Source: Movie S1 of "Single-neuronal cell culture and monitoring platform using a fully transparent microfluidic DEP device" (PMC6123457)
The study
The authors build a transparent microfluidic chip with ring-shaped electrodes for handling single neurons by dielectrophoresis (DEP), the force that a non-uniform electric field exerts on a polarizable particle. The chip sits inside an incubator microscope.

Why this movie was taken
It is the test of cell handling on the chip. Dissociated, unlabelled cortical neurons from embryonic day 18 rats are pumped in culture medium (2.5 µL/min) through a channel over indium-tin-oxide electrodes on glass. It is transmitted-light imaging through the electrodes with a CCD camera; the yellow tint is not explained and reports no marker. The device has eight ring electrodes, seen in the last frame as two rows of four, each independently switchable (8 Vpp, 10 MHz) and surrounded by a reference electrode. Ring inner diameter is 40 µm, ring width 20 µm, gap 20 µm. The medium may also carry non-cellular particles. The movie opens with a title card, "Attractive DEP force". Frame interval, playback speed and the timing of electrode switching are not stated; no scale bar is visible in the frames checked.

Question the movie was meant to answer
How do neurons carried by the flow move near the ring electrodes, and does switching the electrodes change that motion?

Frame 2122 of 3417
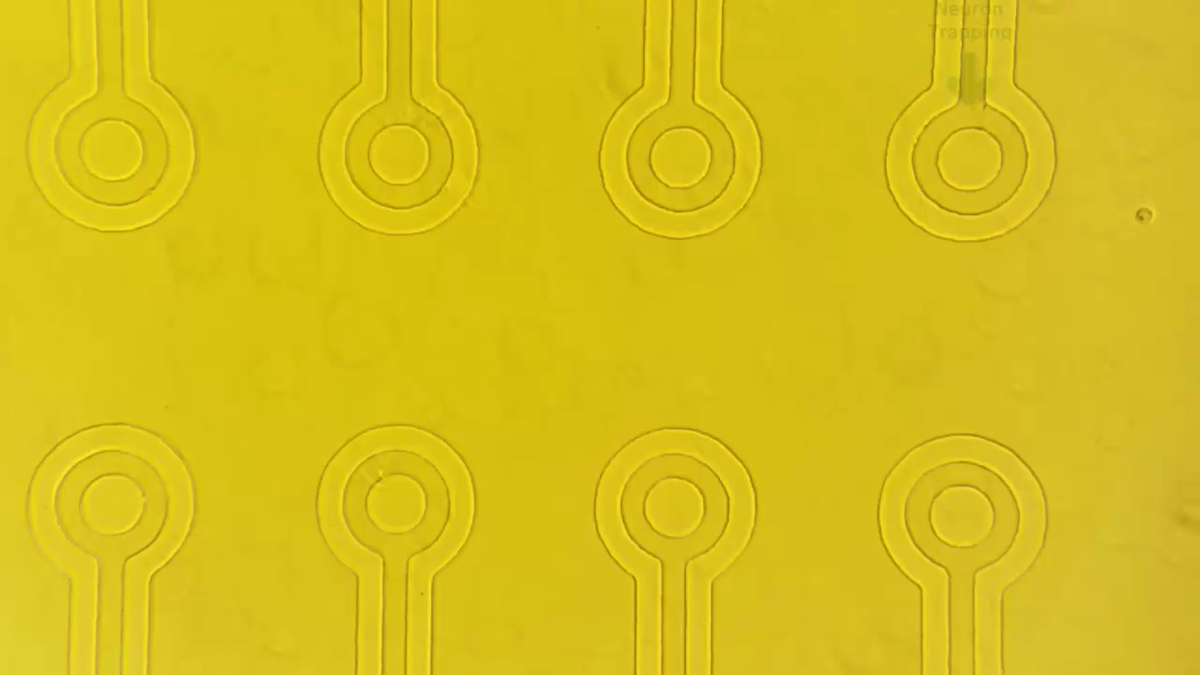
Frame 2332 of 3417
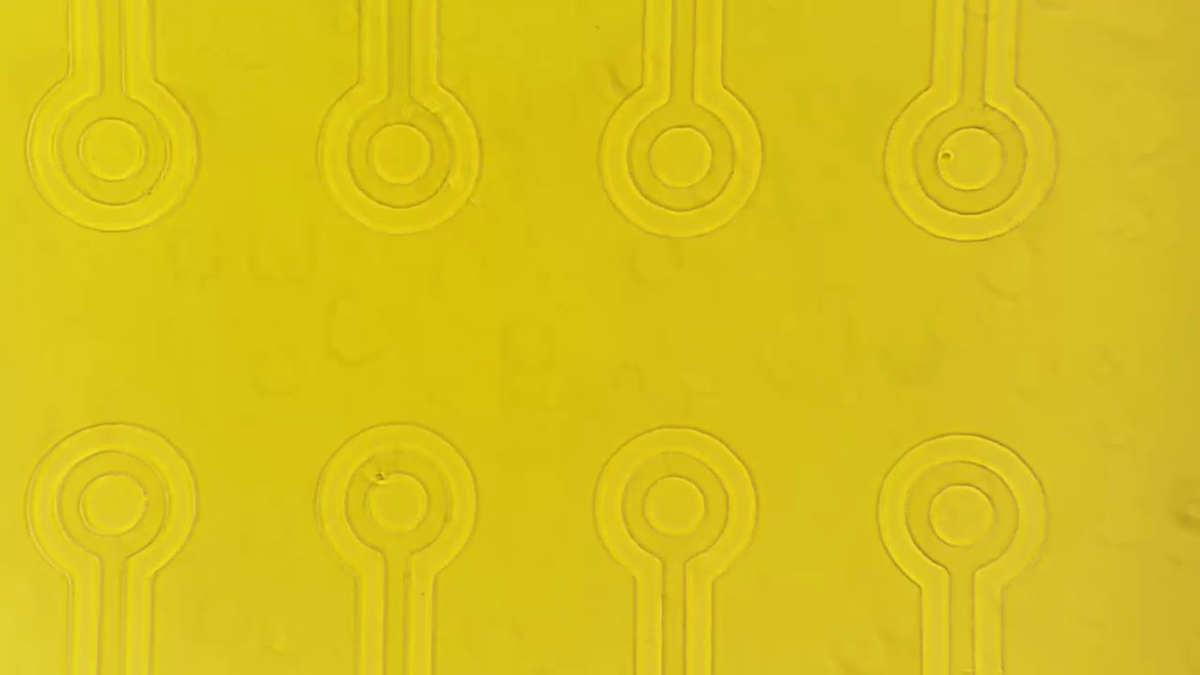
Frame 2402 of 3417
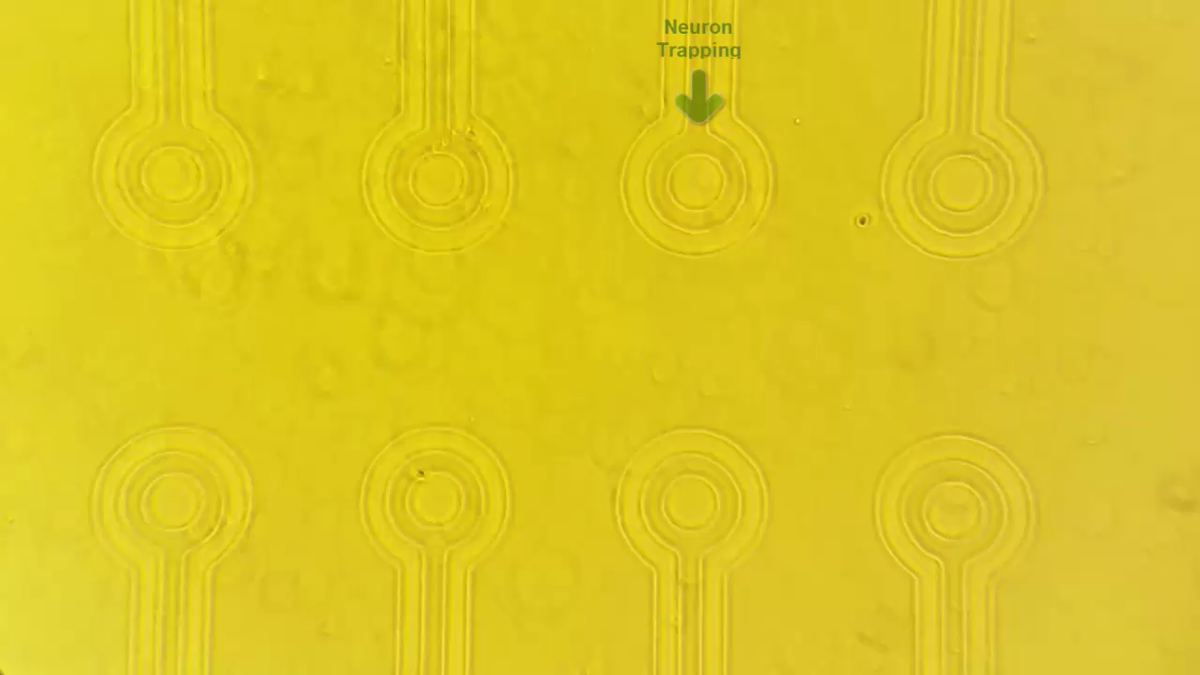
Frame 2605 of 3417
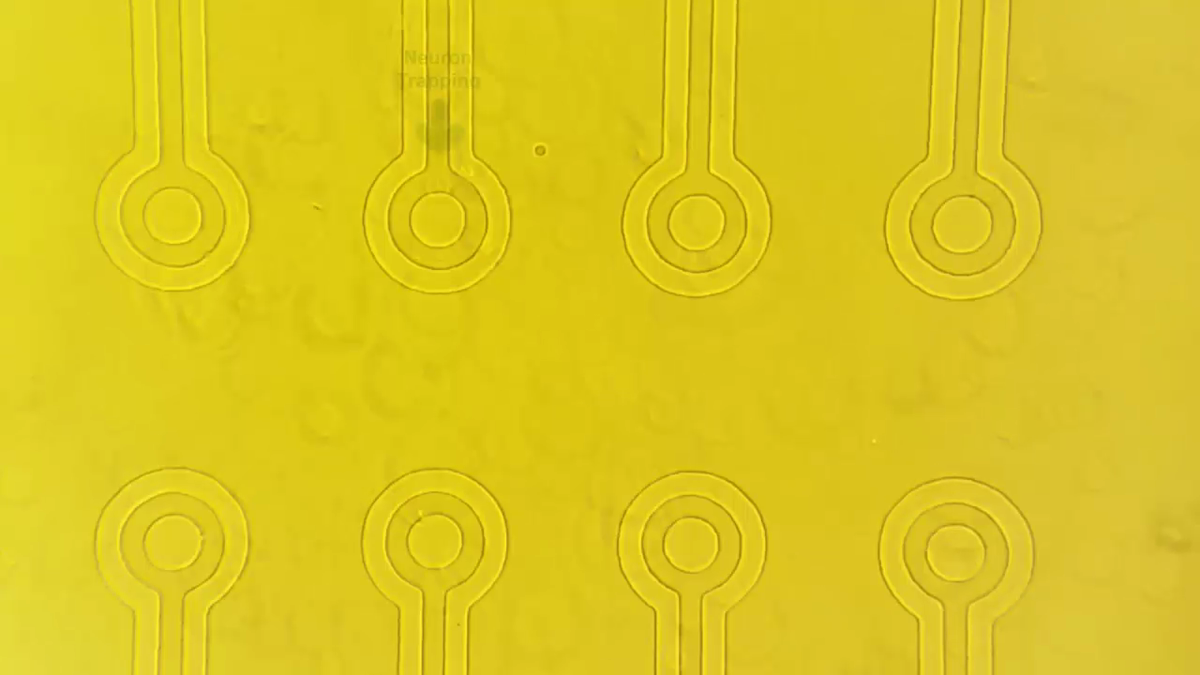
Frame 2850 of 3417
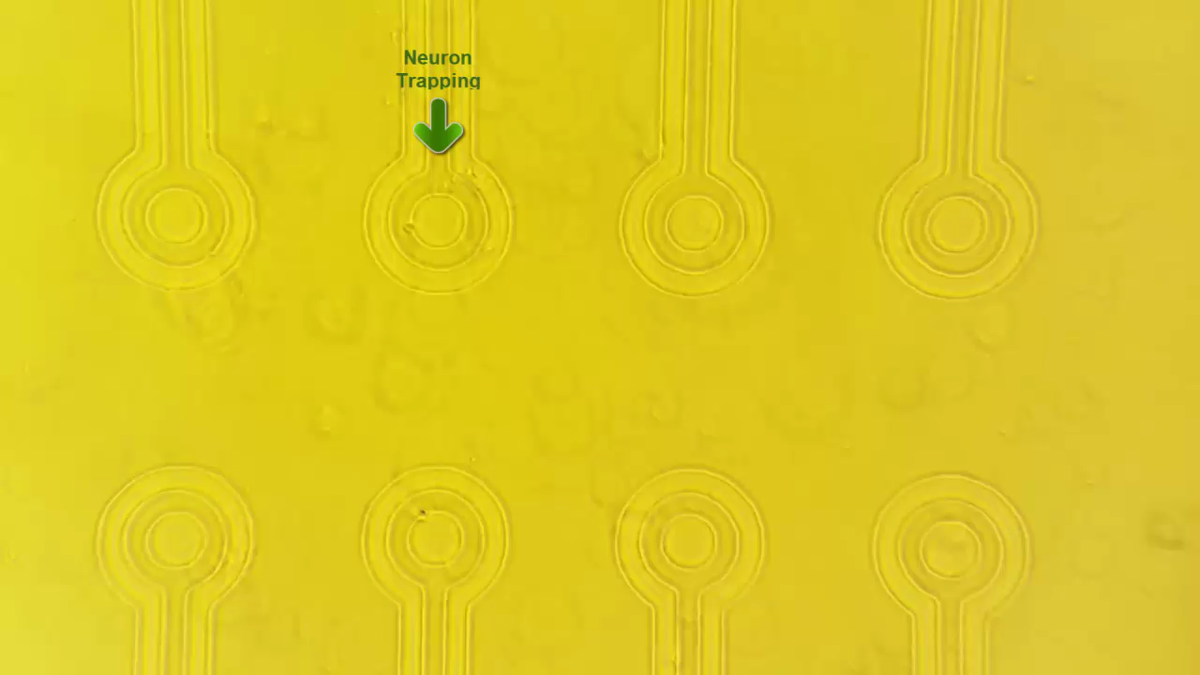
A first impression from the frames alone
A tiny particle enters the same ring as a soma, from the opposite side; dielectrophoresis alone may not explain it. Seen: a soma approaching from the side away from the feed line is drawn into the opening. A much smaller particle drifting past on the feed-line side then turns into the same opening and ends beside the soma (2540). Known: DEP force scales with particle volume and drag with radius, so a body several times smaller should be deflected far more weakly. Inference: a field-driven fluid motion may help. Electrothermal flow is possible in conductive culture medium at 10 MHz, and it would carry bodies of any size and imply local heating of the neuron. Dipole-dipole attraction to the held soma, a lower travel height or a highly polarizable particle could also explain it. The background mentions none of these.

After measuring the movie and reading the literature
Small-looking speck enters trap like neurons do
A small-looking speck was pulled into the same electric trap as a neuron, but out-of-focus neurons in this movie shrink to similar specks and take the same path, so its real size is unknown and no extra fluid force is needed.

What cannot be tested comes first: the movie has one voltage, no tracers, no temperature, no switching log and no focus series, so mechanism is inferred.

The path is real, in one particle. At 2401-2425 it drifts straight past the feed-line side while a soma passes the other side. Between 2425 and 2437 both turn inward although about 80 µm apart, as expected if the ring was energised for the soma. Drift is at most 0.1 px. The particle reaches the soma, crosses its outline, emerges downstream and is leaving by 2599, so it does not end beside it.

The surprise rests on size, and the size is not secure. In 3 of 3 later captures examined, a soma 12-14 px wide becomes a small dot within a few sampled frames of being caught; in one, refocusing restores the full cell. The paper says trapped neurons levitate, so a height change is the likely reason. A small dot here can be a cell out of focus. Against this, the particle is a sharp 4 px dot beside an in-focus soma at 2575-2599, so a truly small body remains possible.

The route is ordinary. Of two later somata passing on the feed-line side, both turn into an empty ring by a similar route. Hence attraction to a held soma is not needed for entry. Nor is the feed-line side special: another soma was over the gap on the opposite side just before moving in.

One measurement counts against a simple answer. At matched positions the particle's motion across the flow is 0.40-0.60 of the two somata's; an earlier unmatched estimate was lower and is withdrawn. A true 3.4 µm body at equal height should reach only about 0.1 by DEP. A lower path, suggested by its slow prior drift, a larger true size, or some fluid motion could each fill the difference. Fluid carrying all bodies equally predicts 1, which is also not seen. Playback speed between segments is unknown.

Absolute estimates do not decide it: the paper's simulated field would move such a body at 200-300 µm/s, but an oxide layer over the electrodes could cut this to 3-4 µm/s, and would cut electrothermal flow more steeply. A rod in the movie and a neuron in Fig. 2b are pushed outward.

The source shows neurons captured and particles repelled, not this co-capture. Traps of this type holding beads and cells are known, as is the competition of DEP with electrothermal flow. What is left is one co-capture and a caution: apparent size in this movie depends on height.

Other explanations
Electrothermal flow as a material contributor: 18%. For: conductive medium, peak rise up to about 2.5 K at full voltage, and the particle is faster than radius-squared scaling IF its apparent size is real. Against: the speed ratio is below 1, the value for pure carriage, in all 16 matched comparisons (4 positions, 2 somata, 2 measures; not independent); the rod (1 of 1) and the neuron of Fig. 2b go outward; oxide would suppress it more than DEP. No tracer or temperature test exists.
Defocused body of larger size: not exclusive with DEP; plausible from checks, but the sharp 4 px dot at 2575-2599 beside an in-focus soma also allows a truly small body. Undecided.
Dipole attraction to the soma: under 3% for capture (80 µm away; 2 of 2 somata enter empty rings likewise). Possible at contact, 2527-2551.
Already heading in with field off: under 3%; about 1 px of y change in 24 frames before, more than 24 px in the next 24.
Positive DEP: about 4%; the body crossed the gap and both electrode edges without collecting there.
Drift or splice artefact: under 2% for 2401-2599.

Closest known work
Nearest opened: PMC6123457 (source): nDEP ring draws in neurons near the opening, levitates them and repels others. Left as new: one recorded co-capture of a small-looking second body, which the paper does not mention.
PMC9333130 (opened, passages): nDEP traps hold 5 µm beads and cells against flow and form aggregates; treats R cubed, height-dependent drag and heating. Differs: electrode shape, 100 kHz, controlled loading.
PMC10971919 (opened, passages): simulated DEP plus electrothermal flow; small particles follow flow more, low-travelling ones less. Differs: simulation, other electrodes and frequency.
PMC10565505 (opened, passages): single neurons on ITO electrodes by positive DEP in sucrose.
PMC10907756 (opened, passages): central nDEP trap with six electrodes.
PMC9786868 and PMC10276874: abstracts in search only, not opened; electrothermal trapping.

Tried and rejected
Entry-speed ratio 0.3-0.4 from unmatched positions: replaced by matched 0.40-0.60 across flow, less favourable to DEP. Ring centre for segment 2935 in a check was about 10 px off; refitted by circle detection. Automatic tracker lost both later somata and jumped onto the soma in the test segment; replaced by local detection. The feed-line-notch entrance was narrowed after a check. The dot near the rod (y 275 to 302) is NOT used as a control: the arrow hid it at 1009-1021, a far body paused at 1003-1009 (possible edit), far bodies also wandered sideways, and the rod may have dragged it. Size by thresholding failed on defocused bodies (soma 6-8 px and particle 6-7 px). Streak maps found no second small particle entering. V^2 versus V^4 is untestable at one voltage.

